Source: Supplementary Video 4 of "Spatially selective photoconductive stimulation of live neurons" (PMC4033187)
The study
The authors culture rat embryonic cortical neurons on silicon chips and test photoconductive stimulation on an inverted confocal microscope. Light lowers the silicon's electrical resistance, so that voltage pulses applied to the chip can be directed to the illuminated region. They compare several silicon surfaces and conventional field stimulation on glass.

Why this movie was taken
It belongs to the set on porous carbonized silicon. The neuron is loaded with the calcium indicator Fluo-4 (brighter when calcium rises), shown in a rainbow colour map, presumably cool for low and warm for high intensity. The scan is zoomed so one cell body fills most of the view, at low pixel resolution. A second laser (555 nm) is on during imaging; 2 ms voltage pulses are given for about 5 s, switched on by hand. Rates used were 1, 5 or 10 Hz; which applies here is not stated. About 34 ms per frame; printed clock 0 to 8997 ms. No scale bar visible.

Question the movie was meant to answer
Does the Fluo-4 signal of a neuron on this substrate change over the recording, and if so, with what time course?

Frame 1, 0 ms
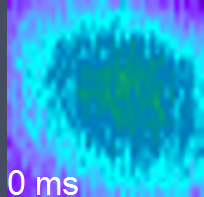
The cell body of a cultured rat cortical neuron fills this view, and it converts membrane voltage into a calcium signal. Neurons like this hold resting cytosolic calcium near 100 nM, more than ten thousand times below the level outside, using plasma-membrane pumps, sodium-calcium exchange and uptake into the ER. When a spike depolarizes the membrane, voltage-gated calcium channels open for milliseconds, calcium enters, and Fluo-4 brightens as it binds it; clearance then takes hundreds of milliseconds or longer, so closely spaced spikes sum. The experiment asks whether voltage pulses, steered through illuminated porous silicon, can depolarize this neuron enough to start that sequence.

The neuron now looks to be at a low, probably resting calcium level: Fluo-4 sits in the low-to-middle part of the presumed scale, highest in the centre of the soma and falling gradually toward its edge. That gradient need not be a calcium gradient, since the soma is thickest there and the nucleus, which often looks bright with Fluo-4, may lie there. The fine patchiness is probably photon noise at this fast scan rate. Fluo-4 is a single-wavelength dye, so one frame gives no absolute concentration, and it cannot show whether pulses have begun; this frame serves as the reference for later change.

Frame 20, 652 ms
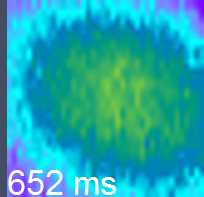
The neuron has abruptly raised its somatic calcium: Fluo-4 drifted down by only a few percent until 549 ms, rose by an estimated 40% within the next 34 ms frame, and by 652 ms stood about 60% above baseline across the cell body. That nearly flat half-second supports the earlier reading of a resting baseline, with the drift probably bleaching or the tail of earlier activity, and the fine patches that reshuffled throughout it fit noise. An onset within one frame suits voltage-gated calcium entry during one or more spikes better than a slow leak or gradual ER release, though store release may contribute. The soma looks wider probably because its dimmer rim now reaches levels formerly seen farther inside, not because it swelled.

The centre and periphery rise by about the same proportion, so no inward-moving front is visible, although out-of-focus light could hide a brief delay. The dim corners brighten in proportion too, so position alone does not exclude added laser light; the continued climb from 584 to 652 ms is easier to explain by calcium. A voltage pulse may have triggered this, but with no stimulus mark, spontaneous or synaptically driven firing remains possible.

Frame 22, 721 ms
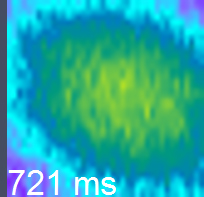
The neuron is still gaining calcium about 140 ms after the jump began, and as fast as it did just after the jump, so entry or release is still outpacing the pumps and exchangers. Fluo-4 reaches an estimated 1.85 times baseline by 721 ms, with the core and rim climbing in the same proportion. One side of the soma led slightly at 652 ms and the other is catching up, so entry may have been a little larger on one side. The individual bright specks reshuffle and are probably noise.

The calcium current of a single spike lasts only milliseconds and Fluo-4 binds quickly, so this longer climb needs another contribution. Inward diffusion of calcium on mobile buffers and dye should dim the rim while the core brightens. The rim rises instead, which favours ongoing net supply, perhaps from a depolarization that outlasts the spike, closely spaced spikes or ER release, unless blur from the core brightens it. The time course does not yet identify the trigger.

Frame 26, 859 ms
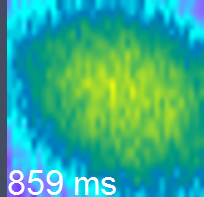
The neuron keeps accumulating calcium, now almost 300 ms after the first jump, and the rise is gradual rather than a second abrupt step. Fluo-4 climbs through the whole soma to about 2.15 times baseline by 859 ms, with rim, flanks and core rising in nearly the same proportion. Because Fluo-4 still climbs, the dye is not yet saturated.

A lone spike's calcium would probably have levelled off or begun to fall in the cytosol by now, so this strengthens the case for sustained supply, through repeated spikes, prolonged depolarization or ER release. In cultured cortical neurons, plateau depolarizations lasting more than 200 ms give much larger calcium signals than spikes alone (PMC11452489). Slow filling of the nucleus is a weaker explanation: the core does not lag the rim, and in hippocampal neurons calcium crosses the nuclear envelope without a measurable delay (PMC1950097). Pulses at 5 or 10 Hz could drive summation, yet no separate steps stand out above the noise, so neither a pulse rate nor spontaneous bursting can be assigned.

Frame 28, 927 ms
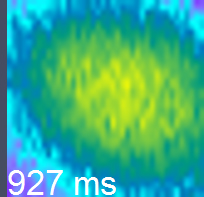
The neuron is still gaining calcium, and the gain has slowed only a little, so supply still clearly exceeds clearance. By 927 ms Fluo-4 stands at about 2.3 times baseline, against 2.15 at 859 ms, and the rise is shared by the core, flanks and rim.

Most of the first load has now arrived during this slow climb rather than in the jump itself, so the neuron is doing more than storing the calcium of one brief spike. The gradual slowing is what sustained supply would produce as removal catches up: in other neurons, calcium pumps, sodium-calcium exchange and ER uptake all work faster as cytosolic calcium rises. A fading depolarization or a fading release from the ER would slow the climb in the same way. Fluo-4 nearing saturation could also flatten the curve, since the dye responds less per unit of calcium as its sites fill. No plateau has been reached.

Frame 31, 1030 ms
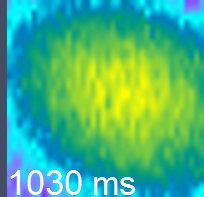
The neuron has not reached its calcium plateau: Fluo-4 keeps climbing, to about 2.5 times baseline by 1030 ms, at nearly the pace of the preceding frames, and the dye still has room to respond. The core reaches the highest levels so far and forms a broad, nearly continuous zone, but the rim has risen by the same proportion. The core gains most signal simply because it was brightest to begin with, probably where the soma is thickest.

This proportional rise speaks against calcium merely moving inward or slowly entering a nucleus under the core, either of which should make the centre lag and the rim fall back. Blur across the soma could mask a modest lag, so the point is not closed, but continued net supply fits best.

The climb has now lasted about 450 ms. At 1 Hz only one pulse would fit in that time, so pulse-by-pulse summation would require 5 or 10 Hz; at 1 Hz, a burst, a prolonged depolarization or ER release would probably be needed. No separate steps show which applies.

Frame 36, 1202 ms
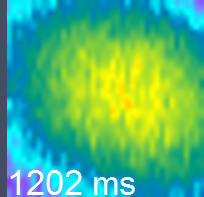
The neuron is still taking calcium into its cytosol faster than it removes it, more than 600 ms after the first jump, but the margin is now narrowing. Fluo-4 rises gradually to about 2.7 times baseline at 1202 ms: the core passes its earlier maximum while intermediate levels spread outward, because rim and flanks gain in the same proportion as the centre. This shared gain again favours supply over inward redistribution, although blur from the brighter centre may add to the rim.

The supply probably includes somatic L-type channels, which in other neurons stay open through long depolarizations or reopen with each spike of a train. Calcium-triggered release from the ER through ryanodine receptors could amplify it. The brightest specks do not stay in fixed places, so they are not evidence of local release sites. The climb since 1030 ms is about two-thirds as steep as before, and the core changes little between 1133 and 1202 ms, but that is too brief to call a plateau.

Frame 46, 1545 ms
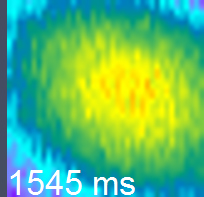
The neuron is still gaining calcium, but ever more slowly, as supply and removal approach balance. Over these 340 ms Fluo-4 rises from about 2.7 to 2.9 times baseline, half as steeply as in the interval before, and the rim gains in the same proportion as the core. The rise since the first jump follows a smooth curve that bends toward a plateau, with no separate steps and no decline.

Almost 1 s after onset, the neuron has therefore lost none of its load. Slow somatic clearance, further slowed by calcium binding to Fluo-4, could preserve calcium already inside, but the continuing gain means some supply persists, such as a fading depolarization or ER release. Repeated spikes nearing balance with pumps and exchangers would also fit, as would partial dye saturation. If one pulse at 1 Hz triggered the jump, the next would be due near 1.6 s; a fresh step then would support that rate.

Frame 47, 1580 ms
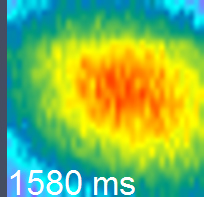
The neuron has just taken in a second, abrupt load of calcium: after a climb that had almost flattened, Fluo-4 jumps within one 34 ms frame, from about 2.9 to 3.8 times baseline in the core, with both flanks rising too. One margin of the soma barely changes along a nearly straight border, probably because the laser scanned it just before the rise. The speed fits voltage-gated entry during one spike or a brief burst.

This step comes about 1 s after the first, as predicted for 1 Hz stimulation, so summation of pulses at 5 or 10 Hz now looks less likely. Spontaneous bursting at a similar interval remains possible until a third step tests it.

The slow climb between steps was therefore probably the aftermath of the first load, such as a prolonged depolarization or ER release, with clearance too slow to restore baseline within a second. In proportion to baseline, this jump is about twice the size of the first frame of the earlier one. The dye was also clearly not saturated at 1545 ms.

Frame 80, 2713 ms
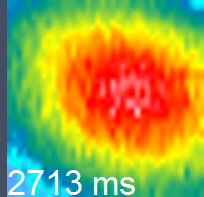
The neuron has taken in a third abrupt calcium load, arriving before the second was cleared, so the loads are stacking, and it has already begun to clear this one. After the 1580 ms jump Fluo-4 climbs for almost half a second, to about 4.5 times baseline near 2.0 s, then slips to 4.25 by 2541 ms. The third jump begins at 2576 ms and peaks at 2610 ms, near 5.1 times baseline and the highest level yet; by 2713 ms the signal is falling.

The scan catches the onset partway through the soma at 2576 ms, about 1.0 s after the second, matching the first interval. That strengthens the case for 1 Hz stimulation, each pulse probably evoking a spike or brief burst. Tissue scanned just after the onset is nearly at full height, centre included, so the rise takes only a few milliseconds. Diffusion from the side membrane is probably too slow for that; entry above and below the optical section, or blur, probably contributes.

The sag before the third step is the first sign that removal can outpace supply, and the immediate fall after it is the second: pumps, exchangers and ER uptake are probably gaining, but too slowly to restore baseline within a second.

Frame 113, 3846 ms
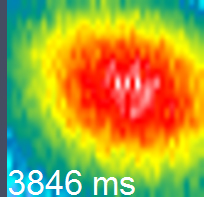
The neuron now clears part of each calcium load between steps, then takes in a fourth. Fluo-4 falls through the soma from the third peak to about 4.5 times baseline by 3.1 to 3.2 s, mostly within 0.3 s of that peak, then holds to 3571 ms. At 3606 ms it has jumped across the whole soma to about 5.4 times baseline, with the most extensive top-level signal so far, and it sinks at once, to about 5.0 by 3846 ms.

The step falls about 1.0 s after the third, and a 1 s rhythm fits all four. This further supports 1 Hz stimulation, though without a stimulus mark the trigger stays inferred. The abrupt part of the second, third and fourth steps is nearly equal in size, so each pulse probably admits a similar amount of calcium.

The first load was followed by almost a second of climbing and the second by almost half a second; the latest two decline from their peaks immediately. Pumps, exchangers and ER uptake probably work faster at this higher calcium, while ER release or a prolonged depolarization may add less. Removal remains incomplete: 0.24 s after its step the fourth load stands above the third at the same delay, so loads are still stacking slightly.

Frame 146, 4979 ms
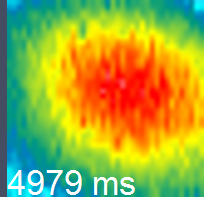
The neuron clears all of its fourth calcium load's visible rise, takes in a fifth, then clears part of that. Fluo-4 falls through the soma for the whole interval, from about 5.0 times baseline at 3846 ms to 4.2 at 4567 ms, below the 4.5 from which the fourth step started. At 4602 ms it jumps to about 5.0, and it sinks to 4.5 by 4979 ms. One margin is still low along a straight border at 4602 ms, as at 1580 ms, so the scan caught the rise partway through, within milliseconds, as expected for spike-driven channel opening. Those two onsets lie 3.02 s apart, three intervals of about 1.01 s, strong support for paced 1 Hz stimulation over spontaneous bursting.

Stacking has therefore ended: about 0.24 s after the fifth step the signal is clearly below its level at the same delay after the fourth. Entry and removal are probably near balance cycle by cycle, with pumps, exchangers and ER uptake working harder. The fifth jump is also slightly smaller than the earlier ones, so calcium-dependent channel inactivation may shrink each load, and Fluo-4 bleaching could contribute. If pulses continue, the next step is due near 5.6 s.

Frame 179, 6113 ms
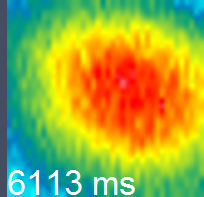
The neuron takes in a sixth calcium load on schedule, then clears part of it, settling into a repeating cycle above its resting level. Fluo-4 declines slightly through the soma to about 5.4 s and changes little to 5563 ms. The scan catches the new jump partway through the soma at 5598 ms, as predicted for 5.6 s; the signal peaks at 5632 ms, near 5.0 times baseline, and is sinking by 5735, 5907 and 6113 ms. Six steps on a 1 s rhythm make 1 Hz pacing still more likely, though no mark shows the pulses themselves.

At 6113 ms, roughly 0.5 s after this step, signal is no higher than at 5151 ms, a similar delay after the fifth. That supports the balance of entry and removal proposed at 4979 ms. Clearance of the fifth load slowed late in its cycle, probably because pumps, exchangers and ER uptake weaken as calcium falls, so the next spike arrived before resting level was restored.

If the train lasts about 5 s, it should now be ending; a missing step near 6.6 s would expose clearance without new entry.

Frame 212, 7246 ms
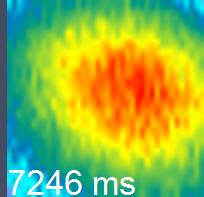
The neuron has missed its seventh calcium load: it goes on clearing the sixth until about 6.6 s, then holds what remains almost level. At a 1 s rhythm the next step was due near 6.6 s, yet Fluo-4 is lower in the core and flanks at 6662 ms than at 6491 ms, and the small core fluctuation at 6868 ms is within noise. Six steps spanning about 5 s match a hand-switched 5 s train at 1 Hz, so the pulses have probably stopped, although a pulse that failed to evoke a spike would look the same until the next is due near 7.6 s.

The soma falls from about 4.45 times its starting signal at 6113 ms to 4.1 by 6.6 to 6.8 s, then loses only a few percent more by 7246 ms. With no new entry apparent, pumps, exchangers and ER uptake are probably removing calcium slowly because Fluo-4 and native buffers hold much of it, and perhaps because mitochondria return some they took up, which would flatten the curve in this way. Dye bleaching could account for part of the fall.

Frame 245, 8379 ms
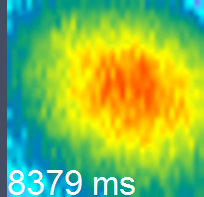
The neuron receives no further calcium load and, after a standstill, resumes clearing what it holds. Fluo-4 shows no step like the earlier whole-soma jumps near 7.6 s, the second missed time on the 1 s rhythm, so a single failed spike is now an unlikely explanation and the stimulation has probably ended.

From 7246 to about 7830 ms the soma stays level at about 4.05 times its starting signal. From about 7.9 s it loses signal again, through 8002 and 8173 ms, to about 3.7 by 8379 ms, when the highest levels have gone from the core. Core, flanks and rim fall together and in proportion. Calcium returned by mitochondria or the ER may have offset removal by pumps and exchangers for about a second, until that return ran down. A small change in focus or laser power could also dim the whole soma at once, but steady bleaching alone fits this uneven fall poorly.

Even about 2.8 s after the last step, the soma remains far above its starting level, so recovery is much slower than entry.

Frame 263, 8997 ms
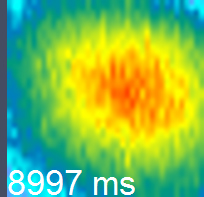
The neuron holds its remaining calcium load almost steady to the end of the recording, about 3.4 s after the last step. Fluo-4 shows no jump near 8.6 s, the third missed time on the 1 s rhythm. After the fall that ended near 8.45 s, the soma loses only about 2% more, settling near 3.6 times its starting signal. The isolated high specks that return between 8482 and 8688 ms are noise. A single slow decay would miss the pause before 7.9 s and the faster loss after it, so removal probably did slow, quicken and slow again, unless focus or laser power shifted.

The soma keeps more than half of its largest rise, so the recovery time remains unmeasured. Pumps and exchangers probably work slowly against calcium held by native buffers and Fluo-4, perhaps with mitochondrial return. Bleaching would lower the signal, so it cannot explain the persistence.

Overall, this neuron's Fluo-4 signal rose in six fast steps about 1.0 s apart, then fell slowly and incompletely. Cells in two of the paper's other recordings step six times at the same clock times to within a frame or two, which points to an external 1 Hz clock rather than each cell's own bursting, although the stimulus itself is not recorded here.

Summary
A neuron keeps cytosolic calcium low with pumps, sodium-calcium exchange and ER uptake. Spikes open voltage-gated channels, and the calcium that enters brightens Fluo-4. This rat cortical soma held a nearly steady baseline until 549 ms, jumped by 584 ms, and then kept climbing for almost a second, to about 2.9 times baseline (estimated from the colour scale). Most of that first load came in the slow climb. Five more abrupt loads followed, first seen at 1580, 2576, 3606, 4602 and 5598 ms. The second was followed by a climb of almost half a second and then a small sag; from the third onward, calcium fell from its peak at once. Loads stacked up to the fourth, which gave the highest signal, about 5.4 times baseline; after it, entry and removal came roughly into balance. No step came near 6.6, 7.6 or 8.6 s. The signal fell until about 6.6 s, stayed almost level to about 7.9 s, fell again to about 8.45 s and then nearly levelled. At 8997 ms it was about 3.6 times baseline, slightly below its level at 1580 ms. Rim and core changed in the same proportion throughout. Pulses at 1 Hz probably drove the steps, with removal too slow to reset the cell between them.

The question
The movie clearly answers whether Fluo-4 changes, and gives much of the time course. The neuron's signal rises in six steps about 1.0 s apart, each starting within one 34 ms frame; where the scan catches an onset partway through the soma, the fast rise takes only a few milliseconds. The signal stays elevated and then falls slowly and incompletely, so full recovery time is not measured. The cause is answered better by comparison: cells in two other recordings from the paper step six times at the same clock times to within a frame or two, and a third also steps six times about 1 s apart. That points to an imposed 1 Hz train of about 5 s rather than spontaneous bursting. No stimulus mark or unstimulated control is shown, and whether the pulses excite this cell directly or through synapses is open. Without calibration, the colour map gives relative levels, not concentrations, and bleaching is uncorrected.

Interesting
First, the neuron's response to a load changed: calcium climbed for almost a second after the first step and half a second after the second, but fell at once after later ones. The cells in the other recordings had begun to decline well before their second step, so this long climb is unusual. Rim and core rose in proportion, which argues against inward diffusion or slow nuclear filling, though blur limits the test. A prolonged depolarization or ER release early, and calcium-activated removal later, would fit. Confident of the change, unsure of the cause. Test by recording voltage, and by blocking ryanodine receptors or SERCA.

Second, the neuron kept more than half of its largest rise 3.4 s after the last step, and cleared it unevenly, with a pause of about a second. Dye buffering or mitochondrial return could explain this, as could phototoxic stress; a shift in focus or laser power could mimic the second fall. Confident of the persistence and of the uneven signal, unsure why. Test with longer recordings, less or lower-affinity dye, mitochondrial exchanger block, and laser-only controls.

Third, the loads stopped accumulating after the fourth. The second to fourth jumps were nearly equal and the fifth and sixth slightly smaller. Faster removal, smaller entry through calcium-dependent channel inactivation, dye nonlinearity or bleaching could each do this. Moderately sure of the balance, unsure of the mechanism. Test by recording voltage and calcium current together with a ratiometric dye.

